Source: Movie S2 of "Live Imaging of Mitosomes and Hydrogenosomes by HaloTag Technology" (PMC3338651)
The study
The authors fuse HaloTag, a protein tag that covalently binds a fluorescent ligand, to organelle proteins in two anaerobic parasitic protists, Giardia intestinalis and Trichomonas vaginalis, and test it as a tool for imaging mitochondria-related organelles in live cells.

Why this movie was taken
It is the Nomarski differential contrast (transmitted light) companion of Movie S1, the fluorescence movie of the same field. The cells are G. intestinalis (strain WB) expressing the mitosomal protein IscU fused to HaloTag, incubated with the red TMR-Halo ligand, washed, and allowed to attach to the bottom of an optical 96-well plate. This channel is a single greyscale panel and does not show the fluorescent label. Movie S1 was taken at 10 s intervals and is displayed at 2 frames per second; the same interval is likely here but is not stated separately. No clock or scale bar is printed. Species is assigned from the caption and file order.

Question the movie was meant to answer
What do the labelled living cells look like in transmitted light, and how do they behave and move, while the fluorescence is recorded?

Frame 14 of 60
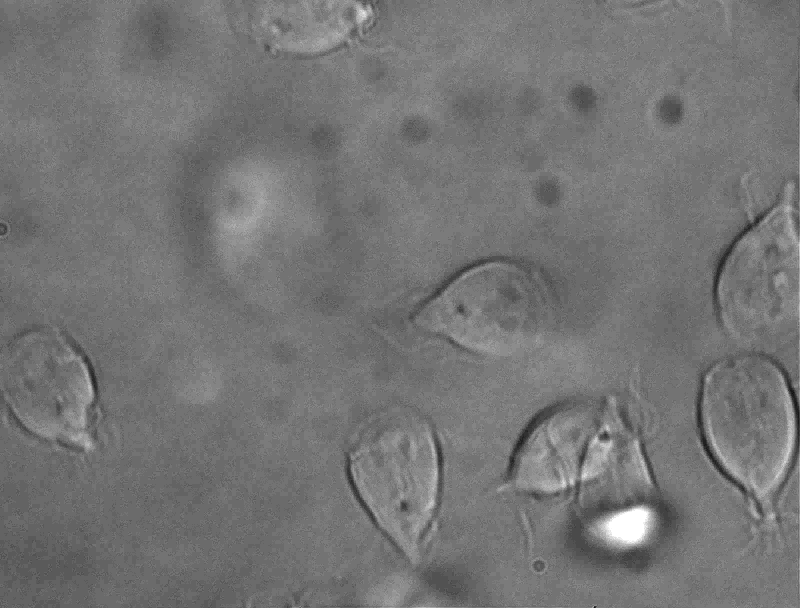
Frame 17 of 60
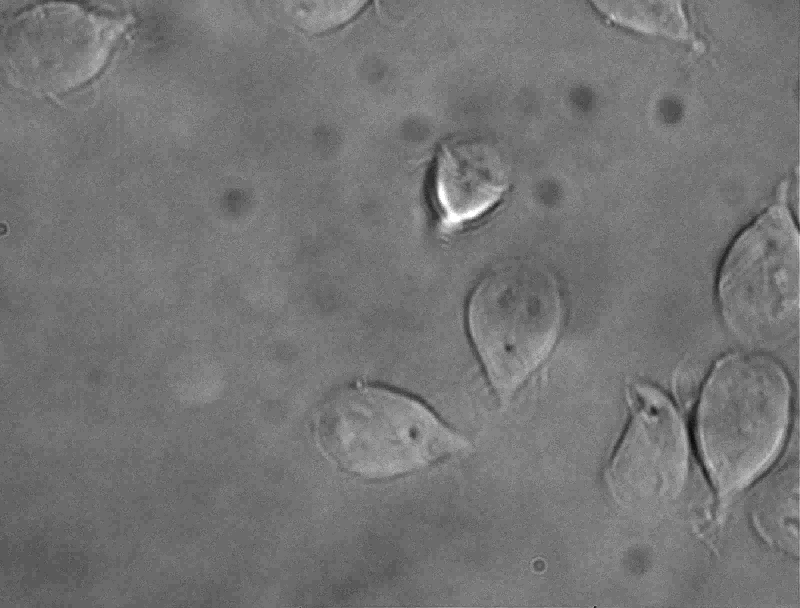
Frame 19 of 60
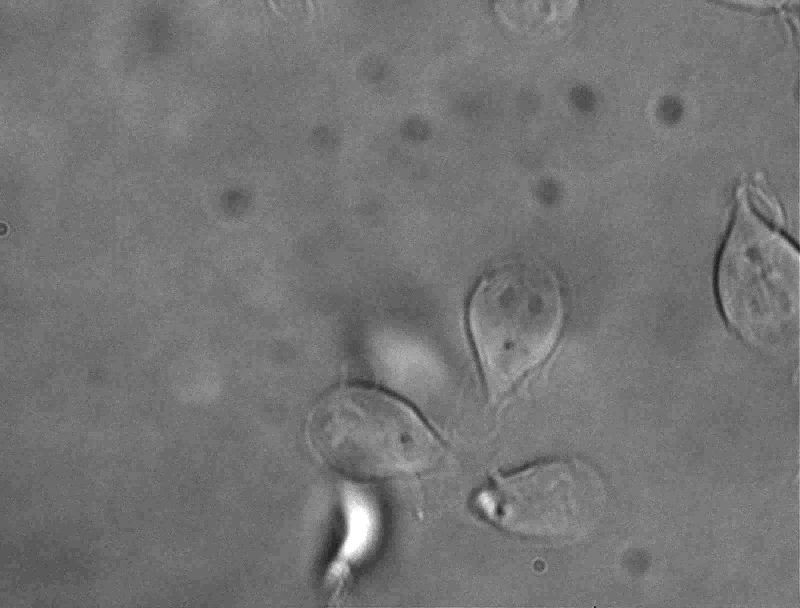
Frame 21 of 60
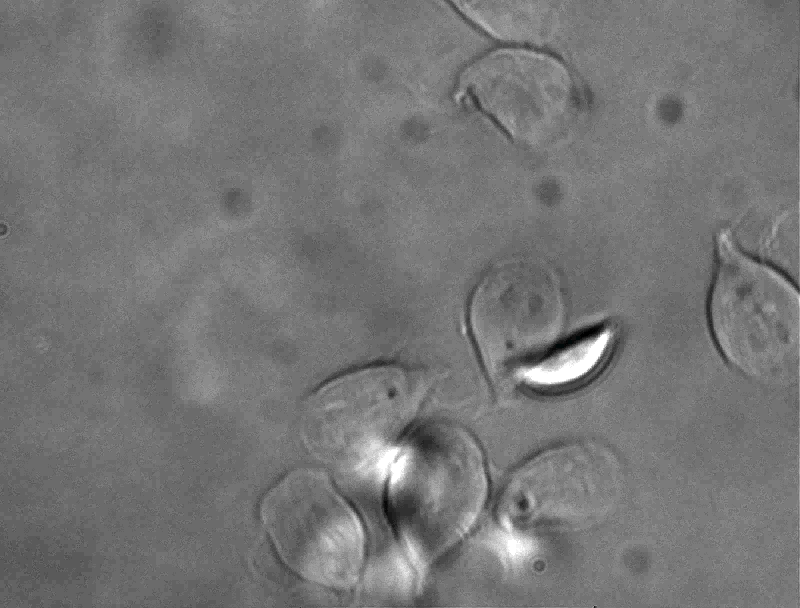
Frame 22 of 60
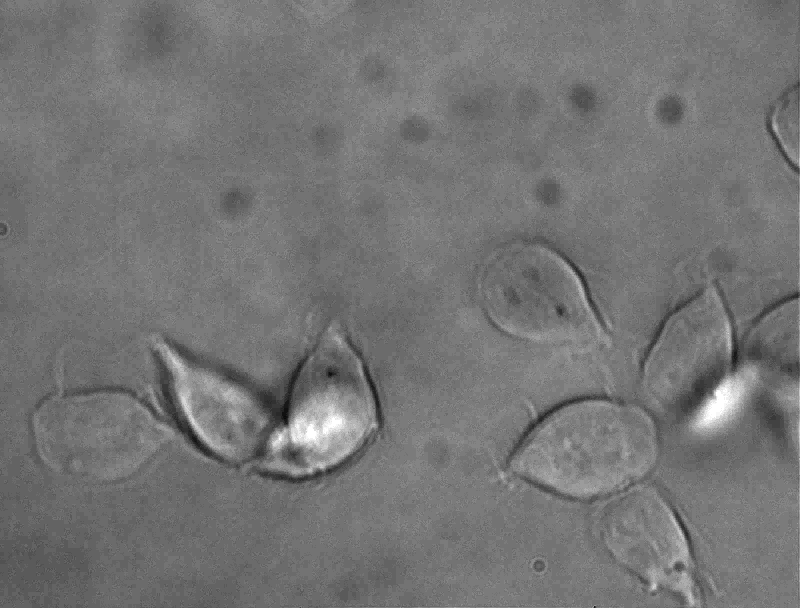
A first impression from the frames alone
An anchored trophozoite completes a full turn by discrete slip-and-hold steps without losing its place. Seen: the tail, dark body and nuclear pair rotate together in large steps separated by holds, all large net pivots in one sense, while the nuclear midpoint moves far less than the tail. The cell ends near its first heading. Established: the ventral disc is usually described as holding or releasing, and skimming with a partly lifted disc is known. Inference: this may be an intermediate state that resists translation but permits rotation, for example a rim contact with low torsional resistance.

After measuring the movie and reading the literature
Settled Giardia cell swivels full circle
One Giardia cell settled on the bottom of a dish turned through a full circle in ten minutes, pausing between turns and mostly going one way, around a point just in front of its nuclei that drifted only part of a cell length.

Giardia trophozoites hold to surfaces with a ventral disc. The first reader saw one settled cell turn a full circle in steps while keeping its place. In that one cell the turn is real. What holds the cell is untested: there is no contact imaging, no disc label and only one fluorescence and one transmitted-light image every 10 s.

I measured heading by registering the mitosome pattern in the companion fluorescence movie and checked it against nuclei and dark body in transmitted light. Net rotation is -357.5 degrees, anticlockwise on screen. Of 59 intervals, 36 change by less than 3 degrees and nine by more than 15. Nuclei, dark body and mitosomes turn as one rigid pattern.

Three parts of the claim narrow. One of nine large turns runs backwards (frames 44-45, about +44 degrees). 'Slip' is unproved: transmitted light is taken after fluorescence in each frame, and at that moment the turn was clearly part done in three of nine, almost finished in two and not begun in four. And place is kept only roughly: the pivot drifts 44 px in a cell about 150 px long.

The pivot itself is well supported within this cell. A pivot fitted to eight large turns predicts the ninth with a median error of 3.3 px, against 16.8 px when translation directions are randomised (p = 0.0002). Seven of nine are within 5.5 px; the reversal misses by 13 px and turn 50-51 by 8.5 px. The point lies just ahead of the nuclei, where established anatomy places the disc.

A second cell position turns mostly the same way, but wanders, so it supports turning, not fixed-place swivelling. The latter stands at one cell.

My preferred reading, about 65%, is a partly attached cell swivelled by its flagella. Tight skimming circles are the closest rival and grade into it. Detachment and re-landing is unlikely for turns that share the pivot, but cannot be excluded where no intermediate angle was caught, least of all for the reversal. High sliding and low torsional resistance is a hypothesis.

Figure 3A prints this cell at five headings without comment. The nearest opened paper, PMC8805028, reports circular swimming with intermittent attachment; others describe graded attachment and stationary early stages. What remains new is a measured swivel about a point inside the cell; older high-speed work could not be opened. I rate it a new case of a known kind.

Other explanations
1. Tight planar skimming or circling with intermittent stops, no real anchoring (about 20%). For: known on glass and epithelium (PMC8805028); second cell turns the same way while wandering; pivot slides 1.5-11 px per turn. Against: pivot shared by most turns; median shift 0.7 px per frame in holds.
2. Full detachment and re-landing within gaps (about 10%). For: 4 of 9 turns show no intermediate angle. Against: 3 of 9 do; those 4 include turns 21-22, 24-25 and 49-50, which fit the shared pivot to 3-6 px; cell in focus. The reversal 44-45 (no intermediate angle, 13 px miss) is the turn best explained this way.
3. Flow or collisions (about 4%). For: neighbours or debris near the cell at frames 15, 21, 47-48, 50; flow orients attached cells (PMC2238710). Against: turns at 36-37 and 41-42 have no obvious contact; steady flow would align, not rotate through 360 deg. Not tested quantitatively.
4. Body twisting over a fixed disc (<1%). Against: nuclei and mitosomes rotate 360 deg together; disc unseen.
5. Image artefact or cell swap (<1%). Against: same mitosome pattern throughout, static dirt fixed.

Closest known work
NEAREST: PMC8805028 (opened): Giardia on epithelium alternate circular planar swimming with intermittent attachment, flagella beating while stopped; cites circular swimming on glass. Same: turn-and-stop confined to a small area. Differs: translating tracks at roughly 30-40 um/s. LEFT AS NEW: a measured, minutes-long swivel about a reproducible point inside one cell.
PMC3150270 (opened): TIRF stages of attachment, partial rim contact when skimming, anterior flagella proposed for rotation; no in-place turning in the passages read.
PMC8986099 (opened): early-stage cells skim or remain stationary; no rotation in the passages read.
PMC9089883 (opened): flange is the primary contact in skimming; no rotation in the passages read.
PMC2238710 (opened): cells orient upstream under strong flow before detaching (data not shown), so cells not yet detached can turn.
Lenaghan's high-speed swimming work: not found by search and the id tried was not in the open collection, so in-place rotation on glass may already be described there.

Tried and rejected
Automatic dark-spot detection in DIC failed on outlines; replaced by fluorescence registration. First registration lost frames 27 and 29-36 (r about 0.5); refitted to r 0.95-0.98. Nuclei labels were swapped before frame 22 in the DIC rigid fit (RMS 18 px), so its angles and positions were dropped for the label-independent heading. My earlier wording that turns are gradual was narrowed after testing all nine: 3 of 9 show a clear intermediate angle. A second cell as a repeat of the fixed-place swivel was rejected: it turns but wanders.

